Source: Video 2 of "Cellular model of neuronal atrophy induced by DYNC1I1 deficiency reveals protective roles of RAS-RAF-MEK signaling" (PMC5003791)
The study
The authors use shRNA to reduce DYNC1I1, a neuron-specific intermediate chain of the motor protein cytoplasmic dynein, in cultured rat primary hippocampal neurons, and examine the neurons' dendrites, mitochondria and intracellular signalling.

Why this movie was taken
It is the knockdown half of a pair; the other movie shows a control neuron. Neurons were co-transfected on day 6 in vitro with DsRed-mito (red, labels mitochondria) and shRNA1-6 against Dync1i1, and filmed live five days later on a laser-scanning confocal microscope (Olympus FV1000; the methods give 37°C for mitochondrial motility imaging). It is a single panel showing the red channel only. One frame was taken every 5 s for about 1000 s; the printed clock runs from 0 to 995 sec. Scale bar 10 µm.

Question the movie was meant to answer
How do mitochondria in the dendrites behave over time in a neuron with Dync1i1 knocked down, for comparison with a control neuron?

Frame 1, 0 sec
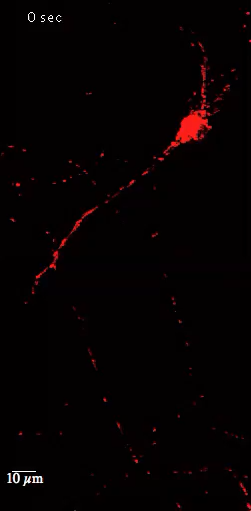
This rat hippocampal neuron distributes its mitochondria between a crowded cell body and long, thin processes, where they supply ATP and buffer calcium far from the nucleus. DsRed-mito reports only the mitochondria, so the plasma membrane and any mitochondrion-free stretches are invisible. From other work, kinesin-1 and dynein move mitochondria along microtubules through TRAK/Miro adaptors. Dendritic microtubules have mixed polarity, so dynein can carry cargo either outward or inward there, and its intermediate chain, here DYNC1I1, couples the motor to dynactin. The shRNA should leave neuronal dynein short of this subunit, and the movie asks whether dendritic mitochondria still travel, oscillate or stay parked.

At the start, five days after transfection, mitochondria pack the soma so densely that they merge into one mass. They extend into a thick process on one side and a long one, probably a major dendrite, on the other. Near the soma this dendrite holds short, separate rods aligned with its axis; about 50 µm out they form a nearly continuous file, so mitochondria do populate distal dendrite. Sparse puncta in faint rows elsewhere probably lie in thin axons or in neurites of other transfected cells. One frame cannot reveal motility, and without the control, this distribution cannot be attributed to knockdown.

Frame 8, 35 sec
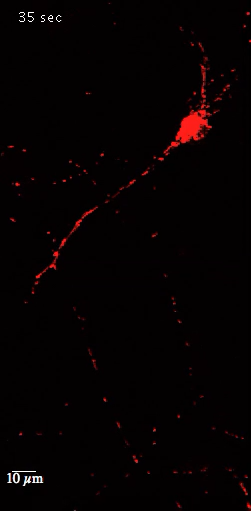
The dendritic mitochondria are parked over these 35 s. The separate rods near the soma and the nearly continuous file farther out keep their order, spacing and gaps, and those in the process on the other side of the soma also hold position. In other neurons, motor-driven mitochondria run at roughly 0.2-1 µm/s, so a sustained run would have covered about 7-35 µm and been obvious here. Small changes at the soma's edge are no larger than flicker.

A sparse, thin neurite far from the soma does transport mitochondria. A thin mitochondrion pulls away from the end of a parked rod at about 10-20 s and travels along the neurite at about 0.2 µm/s, while a smaller one ahead of it covers a few micrometres and joins a parked cluster by about 30 s. Directed movement at this speed fits a motor pulling along microtubules, though I cannot say which motor, or whether this neurite belongs to the same cell.

Stillness in the dendrite does not yet implicate DYNC1I1 loss, because most mitochondria in normal neurons are also stationary at any moment, probably held by docking to the cytoskeleton.

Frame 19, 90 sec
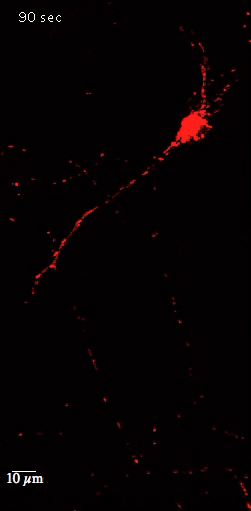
The dendritic mitochondria remain parked, so stillness in this neuron now spans 90 s. In the long dendrite, the separate rods near the soma and the dense distal file keep their order and gaps, and the mitochondria in the opposite process also hold position. No mitochondrion visibly enters or leaves either process. Small rearrangements along the soma's lower edge may be local jostling, but the packed mass hides individual organelles.

In the sparse neurite far from the soma, the moving mitochondrion keeps going in the same direction at about 0.2 µm/s and runs into the parked cluster at about 55-70 s, having covered some 13 µm. The cluster then rounds up, and by 90 s a faint extension starts to leave it on another side, so this may be a pause rather than the end of the run.

Transport is therefore not abolished everywhere in the field, but whether this neurite carries the shRNA is unknown. Parking in the dendrite could reflect weakened dynein, anchoring, or simply normal rest.

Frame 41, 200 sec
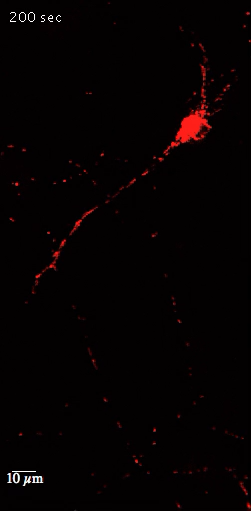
The dendritic mitochondria stay parked through 200 s in the sense that none travels: the separate rods near the soma, the dense distal file and the organelles of the opposite process keep their order. Even a slow run of 0.2 µm/s would have covered about 22 µm in these 110 s, and no rod shuttles back and forth by several micrometres either. Most are probably anchored or lack engaged motors, but the movie cannot separate these causes or tie them to DYNC1I1 loss.

The distal file does break in one place. A thin mitochondrial bridge about two-thirds of the way out fades and parts between about 115 and 155 s, leaving a gap of 2-3 µm between two parked segments. Retraction or division of a thin mitochondrion is probable, as its neighbours do not move away.

In the far neurite, the transported mitochondrion did not end its journey in the cluster. From about 90 to 130 s a thin organelle leaves the cluster along a different path and joins a punctum about 7 µm away, at roughly 0.17 µm/s, which looks like pause, switch of track and stop. Farther back along the first neurite, a faint punctum also begins a very slow creep of about 0.03 µm/s, so motors still work somewhere in this culture.

A mitochondria-poor pocket on one side of the soma, edged by a thin rim of organelles, is probably part of the nucleus and shows no net reorganization.

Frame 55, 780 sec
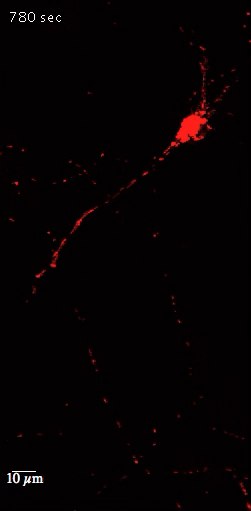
The dendritic mitochondria keep nearly the same arrangement over almost ten minutes, which points to long-lived parking rather than brief pauses between runs. This 780 s image sits out of sequence, straight after 265 s, so everything between is unsampled here, and a round trip or a passing mitochondrion would be missed. The separate rods near the soma and most of the distal file hold their order and spacing, with no net displacement.

The clearest dendritic changes are near the far end. At 260 s a thin strand still joined the bend to the rod beyond it; at 780 s a gap of about 2.5 µm separates the bend from a more compact rod. The next mitochondrion outward also lies farther from that rod, about 4 µm instead of 3 µm. Retraction, division or a slide of a micrometre or two could explain these shifts, which are local remodelling rather than long-range transport.

Beside the soma, a short mitochondrion sits about 3 µm farther out than at 265 s and is dimmer, so it has probably slid along a neurite. Mitochondria along the rim of the presumed nuclear pocket are recontoured, and the opposite process dims, partly from bleaching. Anchoring would explain the overall persistence as well as DYNC1I1 loss does.

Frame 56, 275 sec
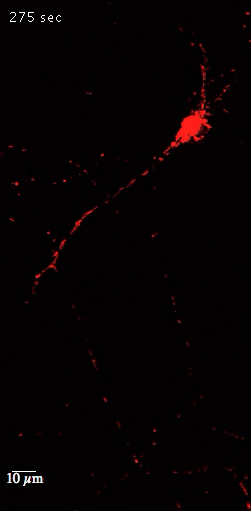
The clock here reads 275 s, so this frame precedes the 780 s one: it shows an earlier state, not a gap healing or mitochondria returning. Between 200 and 275 s a mitochondrion leaves the edge of the soma. A short rod that had rested against the cell body detaches at about 185-200 s and follows a curved path outward, covering about 4 µm at roughly 0.05 µm/s. That is slow for a motor-driven run but steady and directed, so it is probably being carried along a thin neurite, whether of this cell or another.

The dendrite shows no such departure. At the far end of its file, a thin mitochondrial strand links the bend to the rod beyond it, and a short spur projects from the bend; by 780 s strand and spur are gone. The break arose between these times, and a strand dividing or retracting is probable, although a slide of a few micrometres would look similar. The gap that had already opened nearer in the file widens only slightly, to about 3 µm.

The rods near the soma sit in the same places at 275 and 780 s, supporting parking over about 500 s, although unseen excursions remain possible. Around the presumed nuclear pocket the mitochondrial rim differs between the two times, by local rearrangement or focal drift; neither identifies a dynein defect.

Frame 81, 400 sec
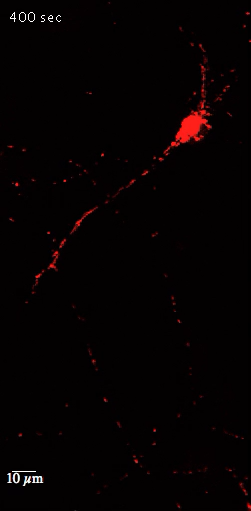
The dendritic mitochondria stay parked through another 125 s: the separate rods near the soma, most of the distal file and the opposite process keep their order and spacing, with no long run. The soma's packed mass and the rim around the presumed nuclear pocket also show no net reorganization.

The short mitochondrion that left the soma's edge finishes its journey. It slides a last 2 µm or so by about 290 s, somewhat faster than before, then stays put, about 6 µm from where it started. A directed advance followed by an abrupt, lasting stop fits motor-driven movement followed by docking, although the motor is unknown and this neurite may belong to another cell.

At the dendrite's far bend, the mitochondrial strand thins and parts near its middle by about 350-400 s. One stub stays attached to the bend and one patch lies beside the rod, so this is probably a division or retraction of a thin mitochondrion. Local remodelling thus continues amid parking, and neither can be attributed to DYNC1I1 loss from this neuron alone.

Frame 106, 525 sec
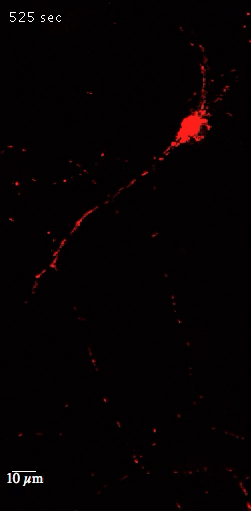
The dendritic mitochondria remain parked through another 125 s. The separate rods near the soma, most of the dense distal file and the organelles of the opposite process show no long run. Even 0.2 µm/s would have carried a mitochondrion about 25 µm. The short mitochondrion beside the soma also stays where its slide ended, which supports docking.

At the dendrite's far bend, the remodelling comes to a head within about 30 s. At 430-440 s the stub on the bend stretches across and meets the patch beside the rod; by 450-460 s it has let go of the bend and its material lies with the rod, leaving a gap of about 2 µm that then stays. So fast a transfer looks like a mitochondrial tip being pulled over, probably by a motor or by fusion with its neighbour followed by division, rather than slow thinning. The spur at the bend persists. Beyond the rod, one mitochondrion in the terminal chain shifts outward by 1-2 µm.

Mitochondria along the lower rim of the presumed nuclear pocket shift only slightly. Abrupt micrometre-scale remodelling without net transport is compatible with DYNC1I1 loss, but equally with ordinary anchoring.

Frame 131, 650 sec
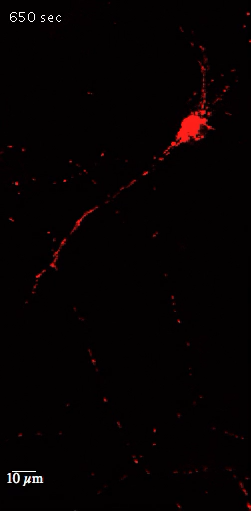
The opposite process, until now parked, transports a mitochondrion toward the soma. One organelle moves inward along the crowded file from about 550 s and covers roughly 4-5 µm by 650 s, at about 0.05 µm/s, passing neighbours that stay put. A slow, directed run past parked mitochondria means that a motor is working in this process; because dendritic microtubules have mixed polarity, the direction alone does not say whether dynein or kinesin moves it, and the movie cannot exclude a thin neurite lying along the process.

In the long dendrite, the separate rods near the soma and the dense distal file keep their order and spacing, with no run entering or leaving. The short mitochondrion beside the soma also holds its place, about six minutes after it stopped. At the far bend the rod, the 2 µm gap and the spur look much as they did at 525 s.

Beside the presumed nuclear pocket, a mitochondrial tip reaches outward by roughly 1.5-2 µm, mostly between 565 and 630 s, while the lower rim thins. A mitochondrion is probably sliding or extending locally, although a focus shift could contribute. Mitochondria can thus still move and rearrange, which neither demonstrates nor excludes a dynein defect.

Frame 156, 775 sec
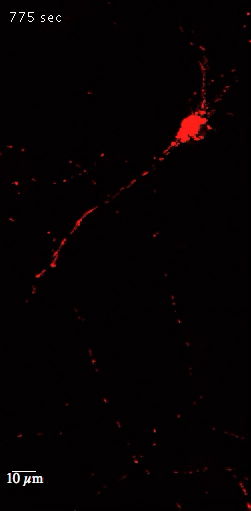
The mitochondrion travelling down the opposite process reaches the soma. It covers another 4 µm or so, at about 0.05 µm/s, and merges with the packed organelles at the base of the process at about 725 s, completing some 9 µm of inward movement. The separate rods and most of the distal file in the long dendrite meanwhile stay where they were, so motility is confined to a few organelles.

The far end of the dendrite keeps remodelling. At the bend the short spur disappears by about 710 s and the rod beyond looks more compact, probably by retraction or coalescence, while the gap between them barely changes. Beyond the rod, the terminal mitochondria draw outward and bunch together, widening their gap from the rod from about 2 to 4 µm. That is a slide of only about 0.02 µm/s, slow enough for drag, retraction or intermittent motor pulls.

In the soma, the patchy lower rim of the presumed nuclear pocket becomes thicker from about 690-710 s, while the projecting tip persists until about 755 s and then looks shorter. Organelles are probably shuffling by a micrometre or so, although a focus shift could contribute. The short mitochondrion beside the soma dims but stays at its stopping place. None of this isolates an effect of DYNC1I1 loss.

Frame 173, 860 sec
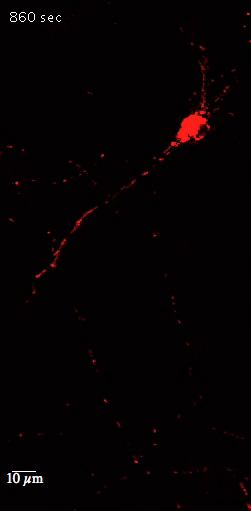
The dendritic mitochondria mostly stay parked for another 85 s. The separate rods near the soma, the distal file and the organelles of the opposite process keep their order and spacing, and the gap at the far bend neither rejoins nor widens. Beyond the compact rod, the terminal mitochondria finish bunching together, about 5 µm from it.

Near the bend, a small mitochondrion emerges from the flank of the dense file. It becomes distinct at about 840-845 s and edges a micrometre or two away, back in the direction of the soma, to lie beside the file among a few parked puncta by 860 s. It may have budded from the file or crossed beneath it in a thin neurite, since the puncta beside it suggest a second process running close to the dendrite.

The soma shows only small changes: the tip beside the presumed nuclear pocket becomes blunter by about 805-820 s and the rim there is slightly recontoured, which fits local sliding or a small focus shift. The short mitochondrion beside the soma is still near its stopping place. Several sparse distant mitochondria look fainter without moving, probably from bleaching or focal drift. The persistence lengthens the parked record but still cannot separate DYNC1I1 loss from ordinary anchoring.

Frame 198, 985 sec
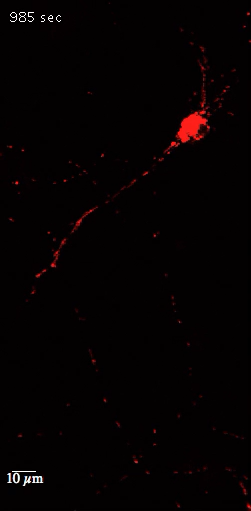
A mitochondrion makes the clearest run near this dendrite. The small organelle that had emerged beside the file near the far bend moves slowly at first, speeds up from about 885 s, slows briefly among the neighbouring puncta at about 905-920 s, then arcs around and heads back to the file nearer the soma, close to it by 985 s. It covers about 15 µm in these 125 s, at roughly 0.15 µm/s while moving. Moving, slowing and moving again in one direction is typical of motor-driven saltatory transport. The path lies several micrometres to the side of the dendritic file, so it probably follows a separate thin neurite, or a fine branch, rather than the dendrite's shaft, and its cell of origin is unknown.

The dendrite itself stays parked: the separate rods near the soma, the distal file, the organelles of the opposite process and the compact rod past the far bend hold their order and gaps, and the terminal mitochondria beyond it have stopped shifting. In the soma, the rim of the presumed nuclear pocket is recontoured slightly, with no net redistribution.

Motors therefore still move mitochondria close to this dendrite while nearly all of its own organelles rest. Sustained anchoring or poor motor engagement would explain the parking; reduced dynein function is a candidate cause, but only comparison with control neurons can show whether DYNC1I1 loss lowers motility.

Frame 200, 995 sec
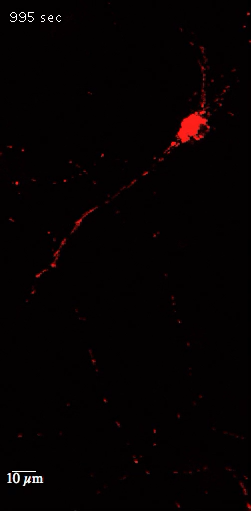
The travelling mitochondrion ends its run at the file. At 985 s it still lies just beside the dense dendritic file; by 990-995 s it can no longer be told apart from it, so it has moved up against the file or passed behind it. Whether it joined the dendrite's mitochondria or merely crosses them in another neurite cannot be decided.

The dendrite's own mitochondria do not visibly move in these last 10 s. The separate rods near the soma, the distal file, the compact rod past the far bend and the organelles of the opposite process all hold position, and the soma's rim changes no more than flicker. A run at 0.2-1 µm/s would have covered about 2-10 µm, so fast transport would have shown, but so short an interval adds little on its own.

The movie therefore ends with this neuron's dendritic mitochondria still distributed far from the soma and almost entirely parked, with micrometre-scale remodelling and only rare, mostly slow movers. That is compatible with weakened dynein, yet also with docking or normal rest; the control neuron, and counts over many cells, must decide between them.

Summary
Neurons place mitochondria along their processes to supply ATP and buffer calcium locally. In other work, kinesin-1 and dynein carry them along microtubules, while docking holds many in place. Here DsRed-mito shows mitochondria packed in the soma, extending into a process on one side and about 100 µm along a probable major dendrite on the other. From 0 to 995 s, the dendrite's separate proximal rods and most of its dense distal file keep their order and spacing; no long run occurs within it.

A few mitochondria do move. By 70 s one runs about 13 µm at 0.2 µm/s in a distant neurite, pauses in a cluster, and an organelle leaves by another path by 130 s. From about 185 to 290 s a short mitochondrion leaves the soma's edge, covers about 6 µm and stops for good. From about 550 to 725 s one moves some 9 µm toward the soma in the opposite process, at only 0.05 µm/s. From about 840 to 990 s one travels about 17 µm beside the distal file, probably in another thin neurite. The file itself remodels: a thin bridge parts at 115-155 s, the strand at the far bend parts by 400 s and snaps over to the rod at 440-460 s, and the terminal mitochondria creep outward by a few micrometres until about 860 s.

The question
Partly answered. In this neuron's long dendrite, mitochondria are almost entirely stationary for about 16 minutes, and the rare movers lie in other processes, are mostly slow, or have an uncertain cell of origin. The paired control neuron differs clearly in its long dendrite: many small mitochondria run for up to tens of micrometres in both directions, with stops and reversals, between larger ones that stay parked. The control dendrite's mitochondrial pattern also changes faster (correlation with itself after 60 s is 0.89, against 0.97 here).

The pair fits reduced motility after DYNC1I1 loss but does not prove it. Processes of one neuron vary: a second, shorter control process changes about as little as the opposite process here. Reported hippocampal dendrites have about 25-30% mobile mitochondria, at 0.43-0.61 µm/s on average (PMC5400476), so rest is common. Knockdown cannot be verified from DsRed-mito, and neurons also express DYNC1I2 (PMC2908135), which could sustain some dynein. Kymographs from many control, knockdown and shRNA-resistant rescue neurons are needed.

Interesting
1. Mitochondria form a nearly continuous file beginning about 45-50 µm from the soma, with separate rods nearer it. The control dendrite also has sparser rods nearer the soma and a dense stretch farther out, so this need not be accumulation from impaired inward transport; synapses or branches may hold mitochondria there. Density profiles with MAP2 and synaptic markers would test this.

2. The strand at the far bend parts, briefly bridges again at 430-440 s, and within about 20 s goes over to the rod. The sequence is clear; whether it is fusion then division, or a tip pulled by a motor, is not. Drp1 imaging, or photoactivating matrix GFP on one side to test continuity, would distinguish them.

3. The inward mover in the opposite process travels at about a tenth of reported dendritic speeds. Weak motor engagement, opposing motors or crowding by parked mitochondria could each slow it. Measuring run speeds beside parked organelles in control and knockdown dendrites, with axon and dendrite markers and a cell fill, would show whether slow runs are a mark of dynein loss.

